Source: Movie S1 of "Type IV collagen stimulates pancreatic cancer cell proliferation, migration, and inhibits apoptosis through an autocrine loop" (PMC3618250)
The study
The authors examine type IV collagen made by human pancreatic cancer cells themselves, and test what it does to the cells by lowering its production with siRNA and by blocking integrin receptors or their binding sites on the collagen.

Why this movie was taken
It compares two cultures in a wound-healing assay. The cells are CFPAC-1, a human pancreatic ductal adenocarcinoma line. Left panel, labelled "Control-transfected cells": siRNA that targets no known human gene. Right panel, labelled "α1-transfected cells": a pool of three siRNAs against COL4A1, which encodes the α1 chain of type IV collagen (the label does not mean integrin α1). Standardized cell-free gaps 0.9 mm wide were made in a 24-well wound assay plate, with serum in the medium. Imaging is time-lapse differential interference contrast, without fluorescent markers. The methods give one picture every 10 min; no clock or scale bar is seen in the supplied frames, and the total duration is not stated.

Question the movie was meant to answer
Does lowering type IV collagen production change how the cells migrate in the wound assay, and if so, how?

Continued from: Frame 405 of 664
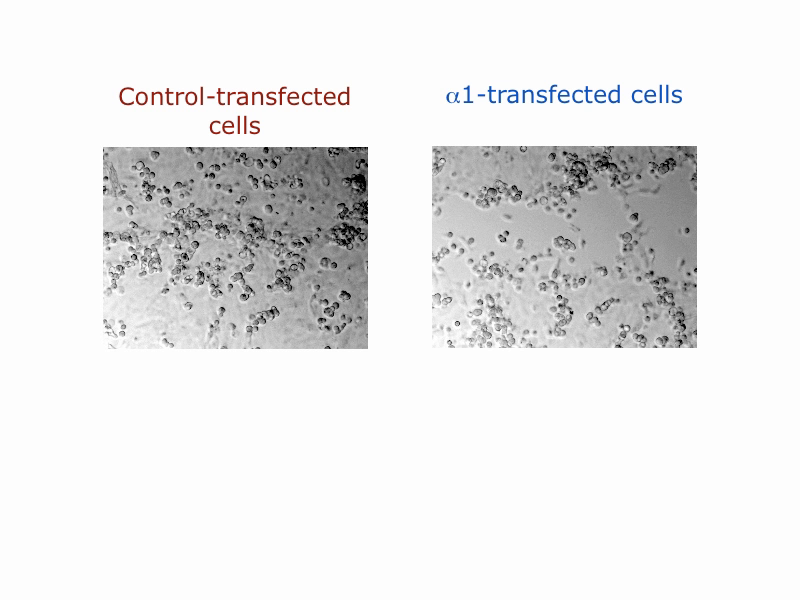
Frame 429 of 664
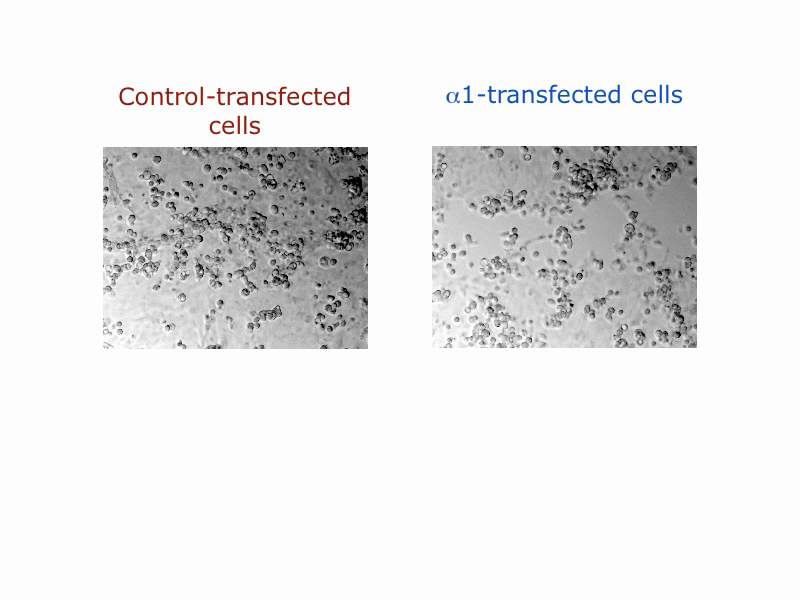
The COL4A1-knockdown cells are beginning to bridge their gap, by thin strands of cells rather than the broad joined sheets seen in the control. In the middle, spread cells from the opposite margin extend toward the compact central cluster, which edges forward to meet them. By the end, a slender, probably continuous link divides the remaining gap into pockets. On the same cluster's other side, an elongated cell stretches back toward the nearer margin. The loose file of cells farther along becomes a more complete chain between the fronts. Both margins also keep moving inward behind these links.

The cluster probably serves as a stepping stone, with integrin traction drawing elongated cells in and cadherin contacts holding them once they touch. Closure is therefore late and patchy, but individual spreading and cohesion still work with less self-made collagen IV. Lower cell density could also produce such sparse bridges. The three-cell group drifts slightly toward the central cluster, still without clear crawling.

The closed control layer keeps its seam, and its drift toward it has dropped to roughly two fifths of the speed it had as the wound closed, so the joined tissue is settling gradually.

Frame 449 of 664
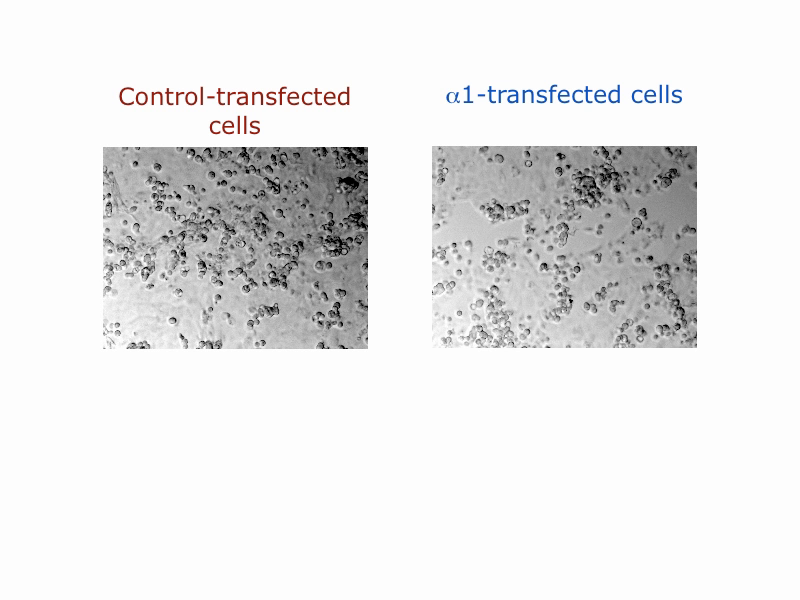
The COL4A1-knockdown cells are turning their slender central link into a broader bridge, so late closure is becoming more sheet-like. The elongated cell beside the central cluster shortens and is no longer distinct, while the three-cell group moves closer to that cluster and spread cells fill the space around them. Contraction along the link may have drawn the group in, though active crawling would look similar. Flattened cells also advance between the opposite margin and the cluster, leaving separate bare pockets on either side.

In the pocket toward the chain of cells, elongated cells extend along its edge and the opening narrows. The other pocket narrows too, as the row of rounded cells on its far side and the cluster facing it are brought steadily closer. Rounded clusters and the thin layer thus move in together, and the thin spread cells probably provide the traction. Both halves now converge nearly as fast as the control sheets did before they met. Recovery of collagen IV, serum ligands or added cells could all contribute.

The closed control layer keeps its seam, with only slow residual movement of its rounded clusters.

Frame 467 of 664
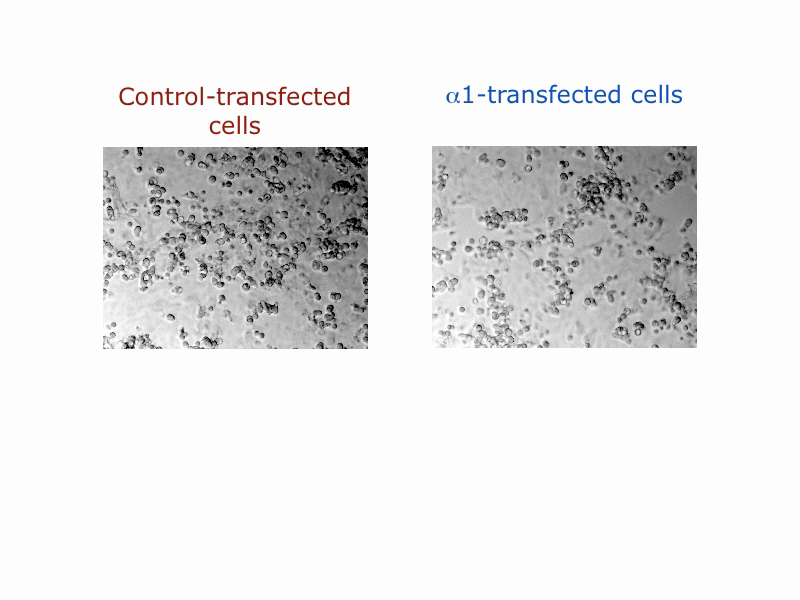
The COL4A1-knockdown cells keep widening their central bridge into a layer, and the remaining openings shrink from both sides. Beside the bridge, the foremost row of rounded cells and the cluster facing it continue to shift toward each other, while the bare pocket between them narrows. They probably ride on, or are pulled by, the spread cells around them, so flattened-cell traction remains the likeliest motor. The inward speed is now about its highest, close to what the control sheets reached before they met, so these cells can migrate collectively once they get going.

On the bridge's other side, faint flattened cells cover much of the ground next to the central group, leaving a bare patch farther toward the field edge. That group bends and compacts with little net travel, as expected for cells held by neighbours on several sides. Late closure is thus increasingly collective, though collagen IV recovery, serum ligands and cell division cannot be separated here.

The closed control layer keeps its seam, with only slow movement of rounded clusters.

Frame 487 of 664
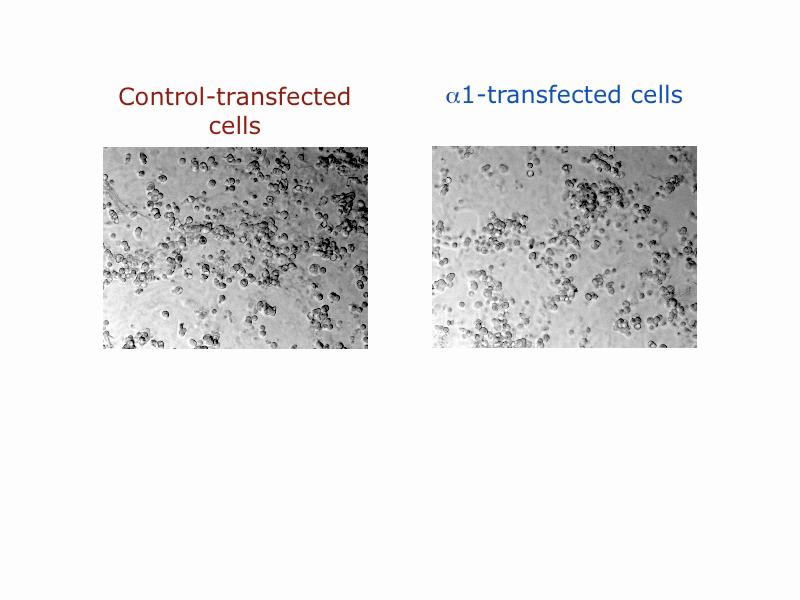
The COL4A1-knockdown cells now join their fronts in a second place. The row of rounded cells beside the bridge bends and compacts as it shifts toward the cluster facing it, and the two become nearly continuous. Both groups probably ride on spread cells beneath or around them, with new cadherin contacts holding them once they touch, although neither traction nor junctions can be seen directly. The neighbouring bare pocket shrinks gradually to a small, smoothly curved opening. Spreading lamellipodia could close it, and a contractile actin cable is possible, but the edge shape alone cannot tell these apart.

The central group loosens and rearranges within the bridge without clear net travel, while the bare patch toward the field edge remains partly open. Closure is therefore nearly sheet-like but still late and uneven.

The closed control layer keeps its seam. One smooth, compact clump on it bends and then becomes irregular, so its cells still change shape or loosen contacts without reopening the layer.

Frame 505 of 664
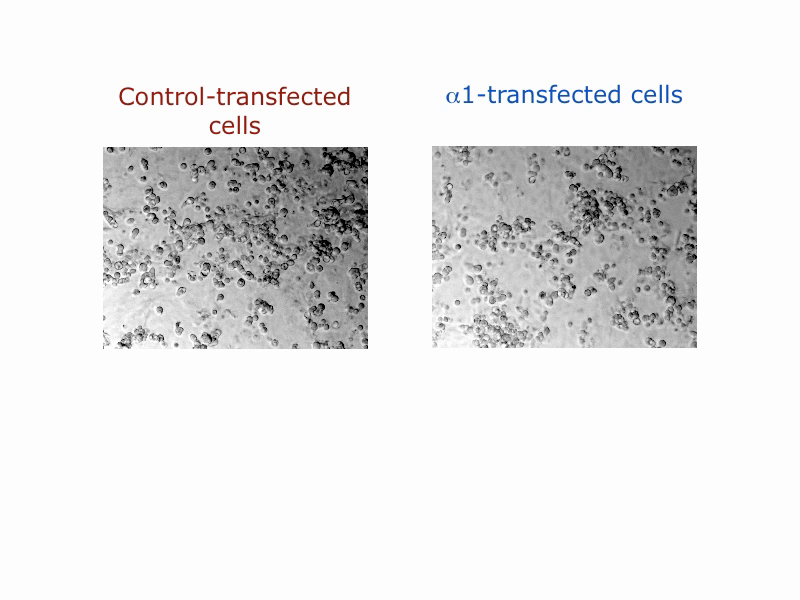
The COL4A1-knockdown cells seal the small, smoothly curved opening beside their bridge during this interval, and it stays closed. Its bare edge fades into faint, flattened cells, while the row of rounded cells next to it travels little. Thin cells spreading from the rim are the simplest explanation. A contractile actin cable is also possible: in other epithelia, inward-curving edges tend to close by purse-string contraction and outward-curving ones by lamellipodial crawling (PMC12527913), and without an actin marker the two cannot be told apart. The bare patch toward the field edge remains at least partly open, so closure is still uneven and later than in the control.

Joining has not stopped the knockdown layer. Cells on both sides keep moving toward the seam, while those at the seam slow down and crowd. Rounded cells at the nearer margin pack into a denser clump, so cohesion persists with less self-made collagen IV; division could also add cells there.

The control layer keeps its seam. Its irregular clump loosens further into individual rounded cells, without reopening the sheet.

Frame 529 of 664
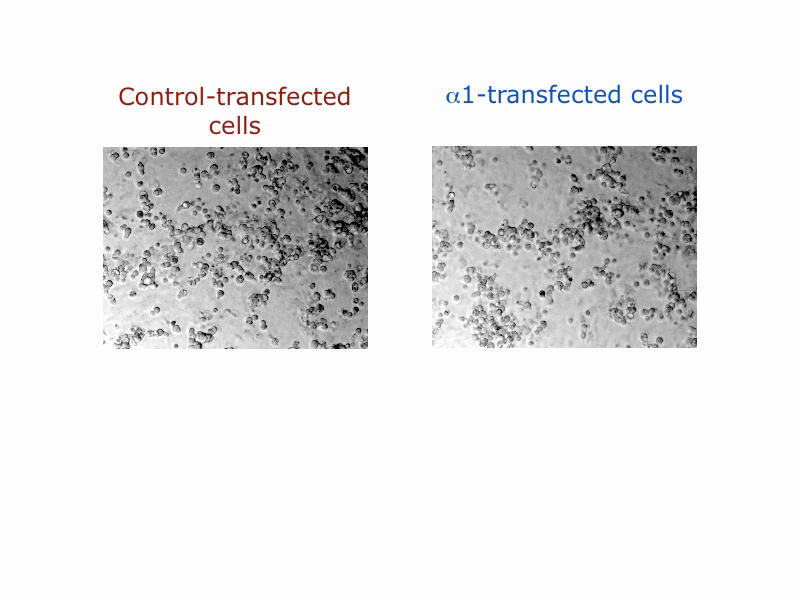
The COL4A1-knockdown cells still flow toward their late seam from both sides, only a little slower than before, and crowd where the halves meet. The row of rounded cells beside the bridge draws closer to the neighbouring group and forms a nearly continuous, uneven band with the dense clump beyond it, which is carried in from the opposite side as it changes shape. The flattened cells beneath probably transport these rounded cells, while cadherin contacts hold them together. The same inward flow followed closure in the control, so the knockdown tissue repeats the sequence later.

Toward the field edge, cells close in on the last bare patch from around it until little open ground can be made out, though its thin border is too faint for me to call it sealed. Near-closure well after the control still fits slowed collective migration, with lower cell density not excluded. One small rounded knockdown cell stays dark and hardly moves, perhaps dying, but a single cell says nothing about overall survival.

The control layer stays closed as its dense clumps loosen into smaller groups, so its integrity does not depend on those rounded cells staying packed.

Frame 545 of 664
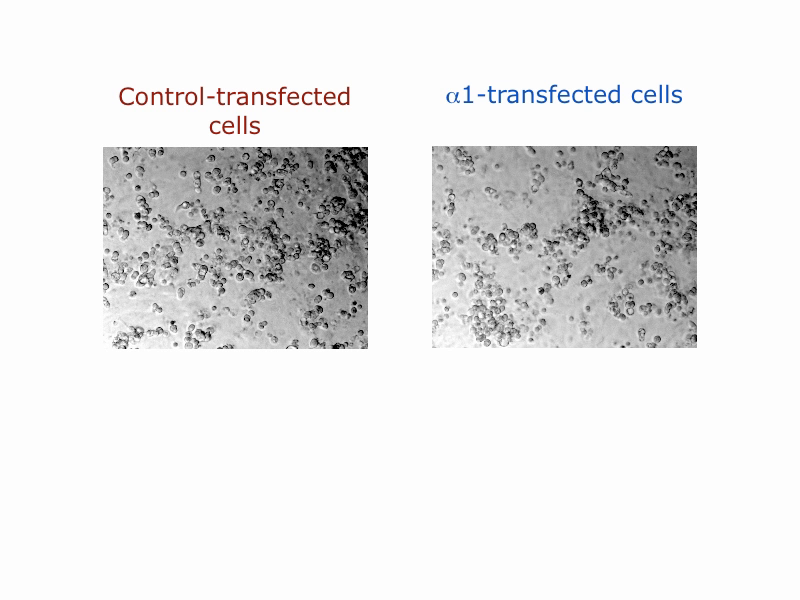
The COL4A1-knockdown cells have covered their wound but are not at rest: both halves still move toward the seam, while the control layer is almost still. Near the seam the cells now mainly remodel. Within the bridge, the dense central group steadily lengthens across the line of the seam and meets a small pair of cells that had stood just apart. Traction from flattened cells beneath, together with cadherin adhesion on contact, probably draws the group out. The row of rounded cells beside it contracts into tight clumps and partly separates from its neighbours, so the continuous band I described was only temporary. The layer beneath shows no clear reopening. At the nearer margin, loose cells also gather into a more compact mass.

Reduced collagen IV production therefore leaves cell–cell cohesion strong, although the rounded cells' packing may also reflect weak substrate grip. The darkened knockdown cell stays nearly still. A similar dark cell lies in the control layer, so possible death is not specific to the knockdown. The control seam persists with only local shuffling.

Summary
CFPAC-1 cells probably close the gap by lamellipodial crawling on integrin adhesions, with cell–cell junctions keeping flattened cells together as a sheet; none of these molecules is visible here. Their own secreted collagen IV is one possible ligand, alongside serum proteins, to which this line adheres less well in other work: weakly to moderately to fibronectin, little to vitronectin (PMC2361410). Times are frame numbers. The series runs from frame 25 to 545 (frames 1–23 hold a still of frame 361); its 109 images would span about 18 h if all are consecutive 10-min pictures.

At frames 31–59 both cultures reshaped their edges without net advance. By frame 127 the control margin was moving, and by frame 193 flattened control sheets advanced from both sides at similar speed. They first joined around frame 299, left only a remnant at frame 343 and closed by about frame 361. Cells on both sides then kept flowing toward the seam and crowding there, slowing to near rest over frames 361–545.

COL4A1-knockdown cells still spread and clustered, but until about frame 275 their nearer margin moved at roughly a third of the control speed. Both margins then sped up gradually, were bridged by thin strands around frame 429, and approached the control's earlier speed by frames 449–467. They sealed a pocket by about frame 501 and were nearly closed by frames 529–545, still flowing toward the seam.

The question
Yes: the COL4A1-siRNA culture closes its wound more slowly, though migration is not abolished. The difference is suggested at frame 127, clear at frame 193 and greatest around frames 299–343, when the control fronts are joining while the knockdown gap still spans about a quarter to more than a third of the field height. The main defect is a slow, late acceleration; the final speed is nearly normal.

The movie answers the question partly. It clearly shows delayed closure, but there is one field per condition, and the knockdown front appears sparser, so fewer attached or dividing cells could contribute. It does not show collagen IV levels or integrin engagement, so the link to reduced collagen IV rests on the siRNA design and other experiments.

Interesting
1. Knockdown fronts accelerate gradually (frames 299–467) until they move almost as fast as control fronts did. Waning siRNA, accumulating residual collagen IV, serum ligands or growing cell number could explain this. The acceleration is clear; its cause is unknown. Test: stain collagen IV over time, add purified collagen IV, and compare stable knockout and division-blocked cells.

2. Control fronts join as broad sheets, whereas knockdown fronts join through thin strands around clusters that serve as stepping stones (frames 299–343 versus 429–449). Less collagen IV may impair coordinated traction more than single-cell motility. I am moderately sure of the pattern, less of the meaning, because density could cause it. Test: match density, track labelled nuclei, and measure traction and directional persistence.

3. In both cultures tissue keeps flowing toward the seam after the fronts meet, and rounded cells are carried in and pile up there. Touching edges therefore do not switch off movement behind them at once; traction, division pressure or relaxing tension could drive it. The flow is certain, its motor is not, and nor is the identity of the rounded cells: dividing, extruded or poorly attached. Test: image nuclei with a histone marker, a death dye and confocal sections, and block division or myosin after closure.

